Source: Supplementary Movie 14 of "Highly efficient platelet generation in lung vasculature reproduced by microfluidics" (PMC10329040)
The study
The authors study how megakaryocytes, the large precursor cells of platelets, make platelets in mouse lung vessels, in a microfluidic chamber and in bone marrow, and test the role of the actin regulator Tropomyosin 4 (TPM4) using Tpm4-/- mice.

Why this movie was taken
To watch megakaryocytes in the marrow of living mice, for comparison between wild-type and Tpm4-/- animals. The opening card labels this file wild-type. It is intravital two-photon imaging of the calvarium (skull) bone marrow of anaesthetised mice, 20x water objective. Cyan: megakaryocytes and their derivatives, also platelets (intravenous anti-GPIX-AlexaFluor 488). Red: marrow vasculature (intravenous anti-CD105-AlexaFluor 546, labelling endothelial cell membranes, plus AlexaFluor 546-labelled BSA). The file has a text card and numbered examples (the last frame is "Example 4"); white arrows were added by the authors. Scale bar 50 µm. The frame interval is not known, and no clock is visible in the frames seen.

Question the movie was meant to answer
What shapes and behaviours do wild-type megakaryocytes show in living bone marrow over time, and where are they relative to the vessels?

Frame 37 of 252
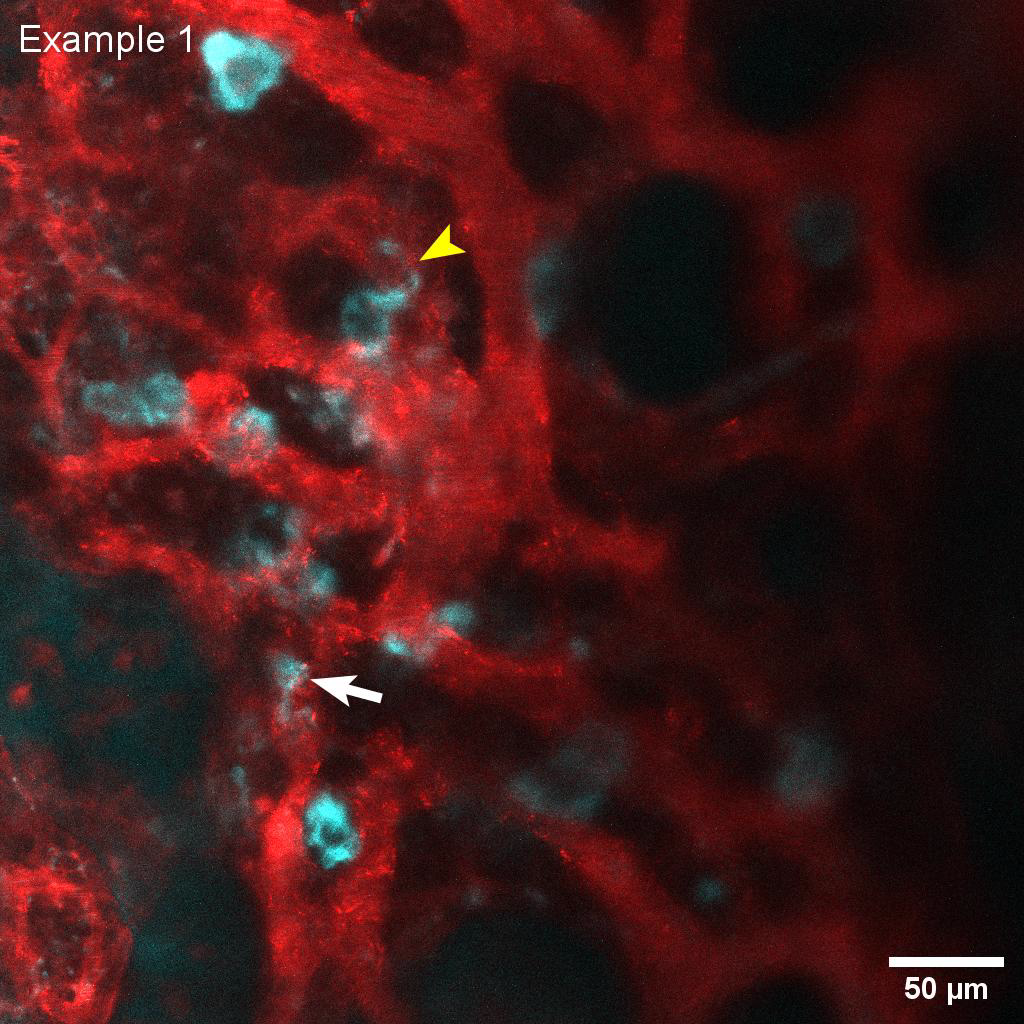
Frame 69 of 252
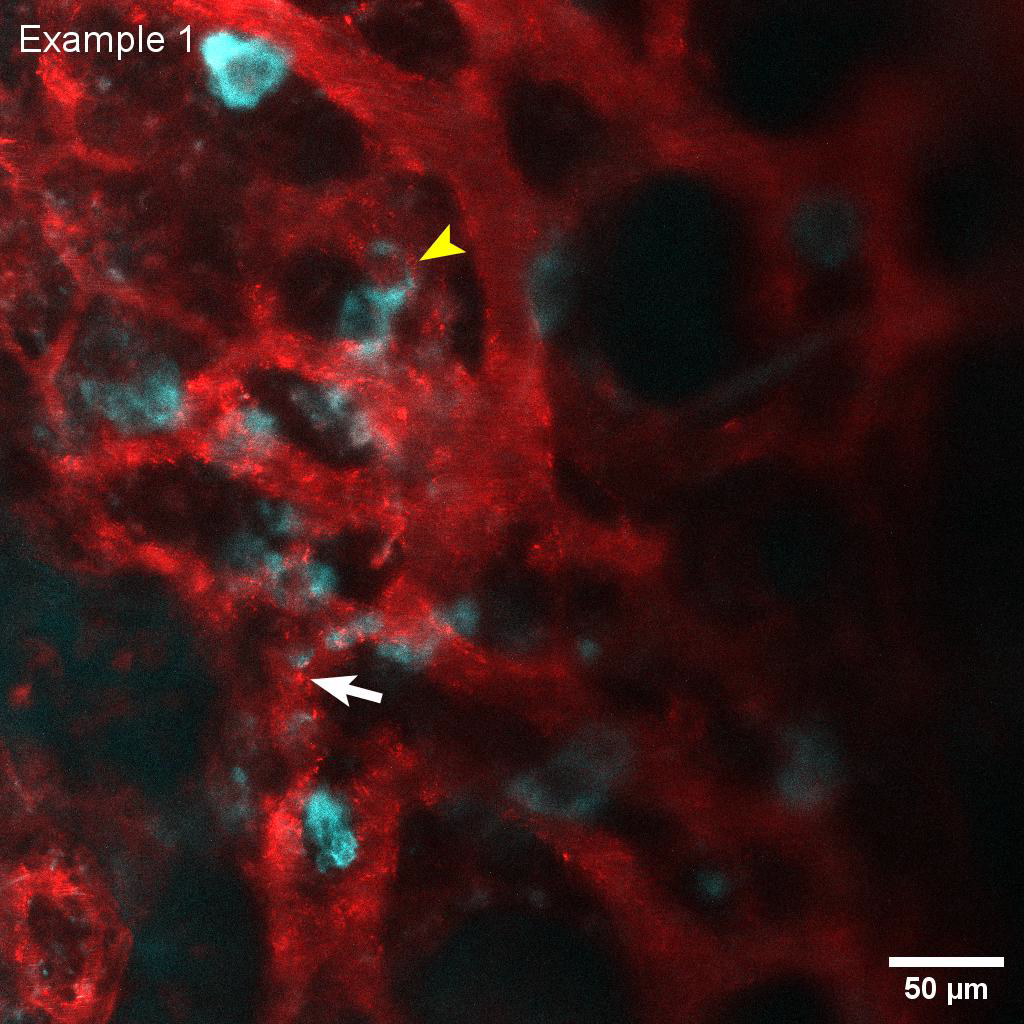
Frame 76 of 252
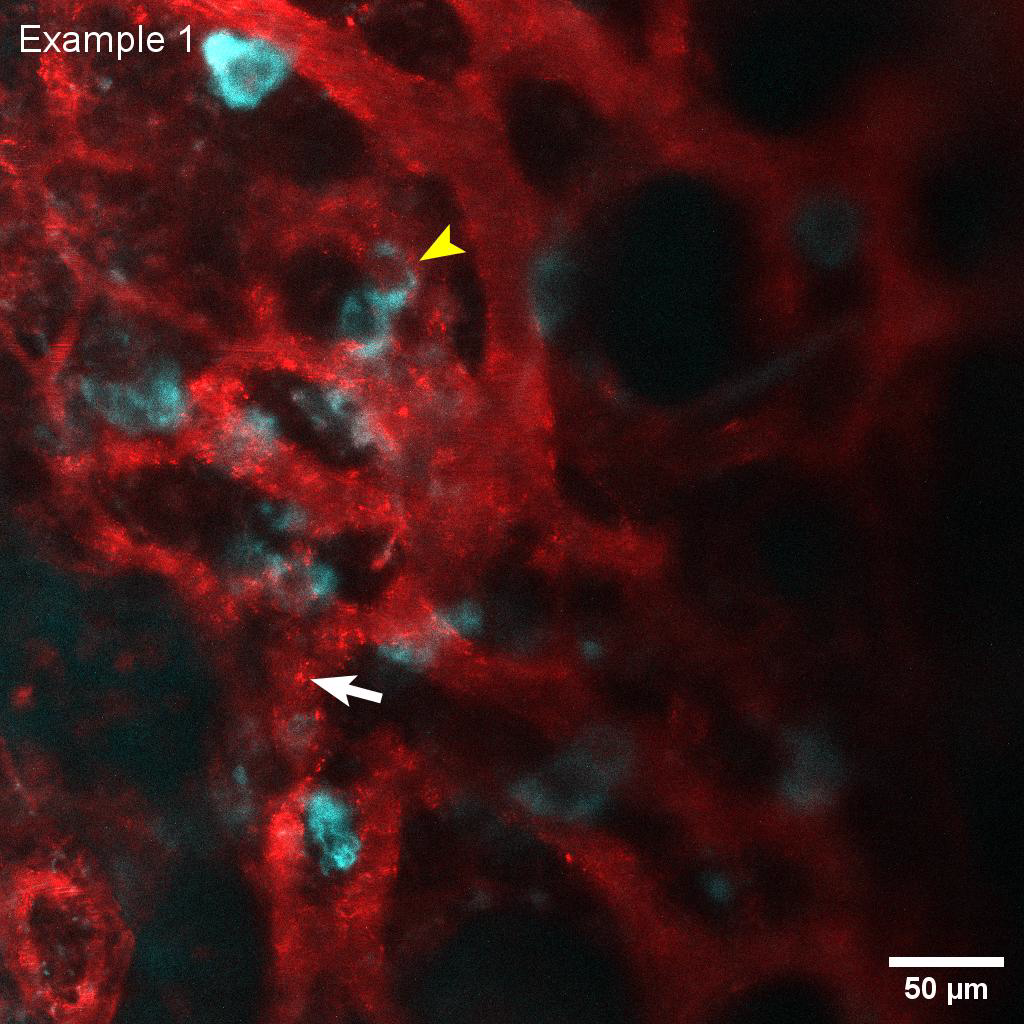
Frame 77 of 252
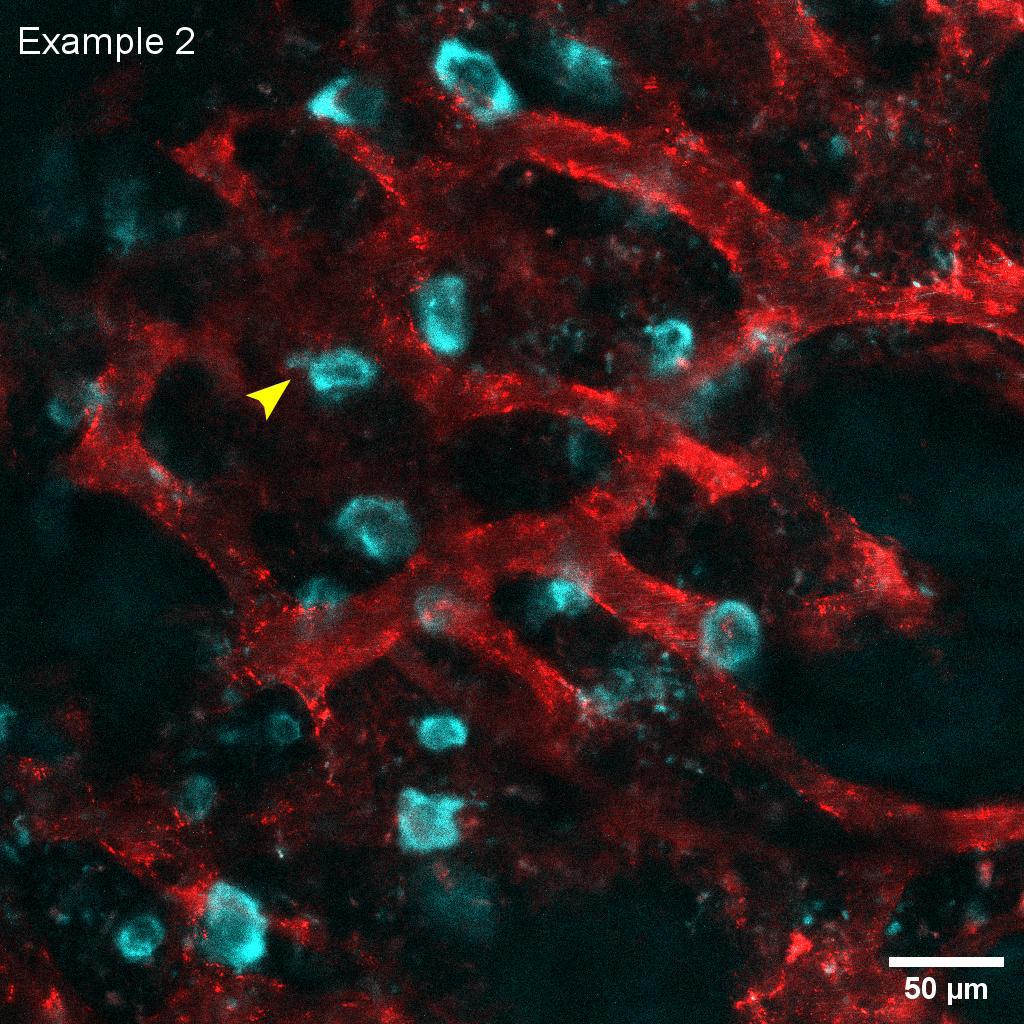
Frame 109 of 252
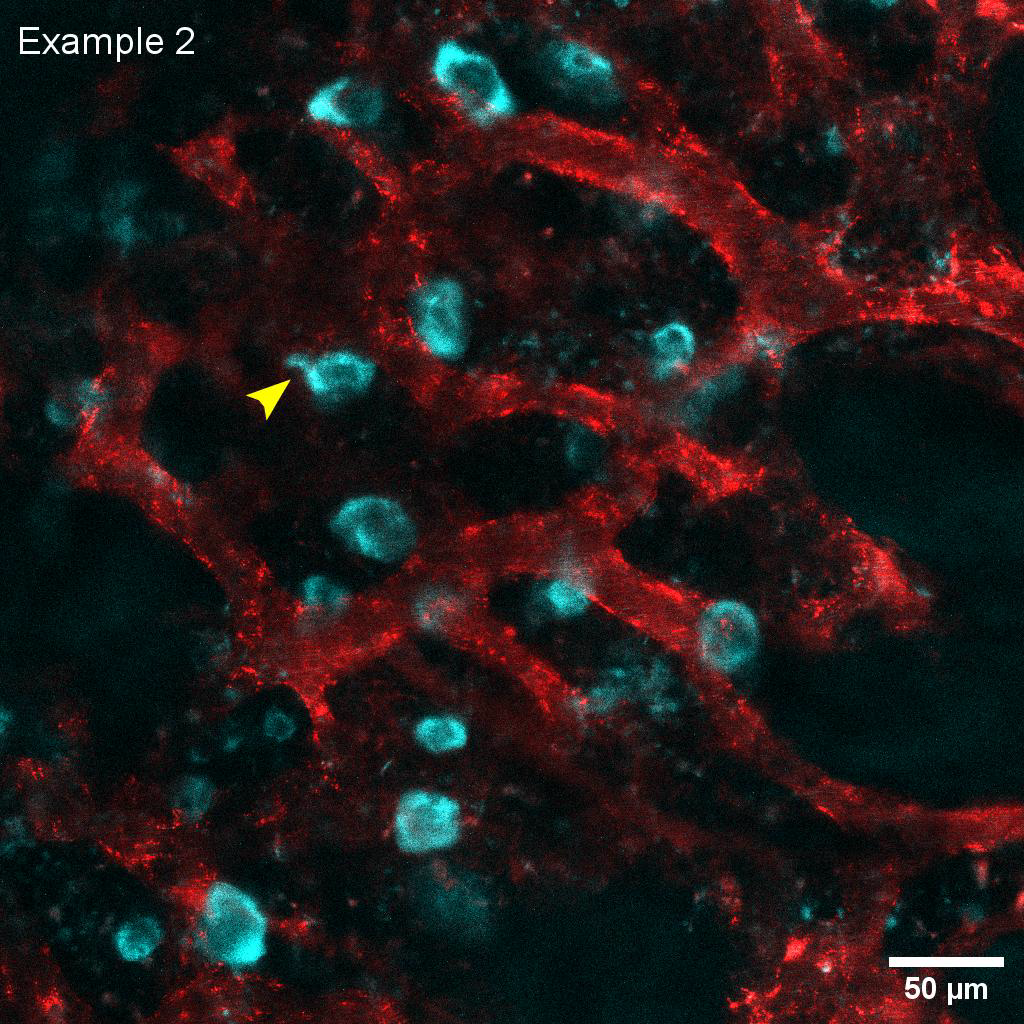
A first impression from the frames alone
One body releases in two modes: a thin thread first, then the whole remainder in pieces. Frames and notes: an anchored body about 33 µm long draws out a thread (about 7 to 25 µm, frames 41-47), which detaches and leaves. The body becomes compact again, then from about frame 60 creeps along the same route, splits into a beaded strand and a trailing piece, and is gone by frame 72. Neighbouring cells and vessels stay put. Known: thin proplatelets and large fragments are usually treated as alternative release routes. Inference: one anchored remnant may pass from thread extrusion to wholesale detachment as its hold on the wall fails, with flow and adhesion, not only an internal programme, setting the fragment size. The slow, stepwise creep suggests tethering or rolling.

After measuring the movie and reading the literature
One fragment sheds a thread, then departs
In living mouse bone marrow, one piece of what is probably a platelet-making cell let go of a thin thread holding roughly 7% of its label and, about eight frames later, crept off along the same path and disappeared in at least two pieces; this was seen in one body only.

The causal claim cannot be tested here: there is no z-stack, flow speed, cytoskeletal marker, parent-cell link or frame interval. What can be tested is the sequence, and it is real in one body.

In a wild-type marrow sinusoid, a GPIX-positive body about 35 by 20 µm sits at the authors' white arrow. From frames 41-43 a thin thread grows from its corner, breaks away about 48-50, moves about 4 µm per frame and is gone by 53. Along its path the signal reaches 27 standard deviations above baseline, while six control bands stay between -4.4 and +1.2. It holds roughly 6-8% of the body's label. The body keeps its outline until about frame 60, so 'compact again' is wrong. Then the whole body creeps along the same path, splits at frame 69 into a 30 µm beaded strand and a 13 µm trailing piece, and is gone by 72.

Several measurements count against a tidy story. The label is not conserved in the creep (123, then 164, then 141), so the body probably also moves in depth. No clear loss of body label accompanies the thread (156.7±3.1 before, 152.7±3.1 after). Field motion repeats about every 16 frames and the episodes share a phase, though its size, about 2 µm, cannot produce them. Neighbouring cells remain in place and the field's sharpness does not change abruptly. Pieces vanishing from a single plane may have gone downstream or deeper.

The full sequence occurs in 1 of 6 bodies followed. Three arrowed bodies in Example 4 stay. In one vessel of the Tpm4-/- movie, one fragment creeps off whole and its anchored neighbour loses about 59% of its label gradually; neither does both. No rate or genotype comparison follows from this.

The best reading is successive release of unequal pieces from a luminal megakaryocyte fragment, which may be a local remnant or a lodged traveller. A platelet aggregate is not excluded.

Fig. 8b of the source shows this body as a still, and the text names its class: large fragments 'releasing heterogeneous structures in the direction of blood flow'. The order of events was not found there. Brown et al., the nearest paper opened, already report large protrusions, luminal anchoring and mostly proplatelet-like free pieces, and argue against shear as the sole cause of scission. What remains new is the order, thin first and remainder second, in a single body: a modest new case of a known kind.

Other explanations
1) Focus change, the body staying in place out of plane: about 0.08. Against: in-plane translation of about 20 µm, splitting, neighbours constant, no abrupt sharpness change. For: label rises 33% then falls, so some z movement is likely, and the last step of each piece may be an exit in z.
2) Thread and body, or head and tail of the body, are different objects: about 0.15. Against: the thread emerges from the body. For: no z-stack, no clear matching label loss in the body.
3) A circulating fragment temporarily lodged there, not a local remnant: about 0.3; this is compatible with the main explanation's two releases and is not excluded.
4) Platelet aggregate shedding emboli (GPIX labels platelets): about 0.1. Against: smooth thread; authors call white-arrow objects megakaryocyte fragments. No test available.
5) Drift, compression or noise: under 0.02. Thread path z 27 versus controls -4.4 to +1.2.

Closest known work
Nearest opened: PMC6211653 Brown et al. 2018. Same: large protrusions dominate entry (over 90%), 72% of free pieces are proplatelet-like, protrusions anchor to lumenal endothelium, one detached protrusion followed from live imaging to EM. Differs: the passages read do not follow one body through thread release and then complete departure; their scission lay in the parenchyma, which argues against shear alone. Left as new: the order of two unequal releases in one body.
PMC10329040 (source, opened): marks this body and names the class; no sequence.
PMC12507435 Masson et al. 2025 (opened): integrin loss weakens anchoring and whole megakaryocytes enter sinusoids; mutant whole cells, not a wild-type luminal fragment.
PMC10572188 (opened): buds and proplatelets counted as separate release types in embryos.
PMC7614665 (search listing only). PMC4442815 not available. Junt et al. 2007 known here only through the source's citation, and could contain similar sequences.

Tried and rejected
Drift as the cause: real, but about 2 µm at most. An unregistered region suggested a 20% dip in body label during the thread; after registration a smaller dip (156.7 to about 136-146 at frames 42-48, recovering to 155-159) remains in a fixed box but the traced mask shows little; not used. Conserved label during the creep: tested and rejected (123, 164, 141). Matching label loss from thread release: not resolved. Recovery to a compact shape: not supported. Pieces further downstream after frame 70: none found. Frame interval from Fig. 8a: about 11 s fitted Example 4 by eye, but the same interval did not fit Movie 13, so no µm/s given. Control bands in a check drift down to -12 late (bleaching and loss of the body's own light), and one band reaches +14 at frame 69 because the strand crosses it.

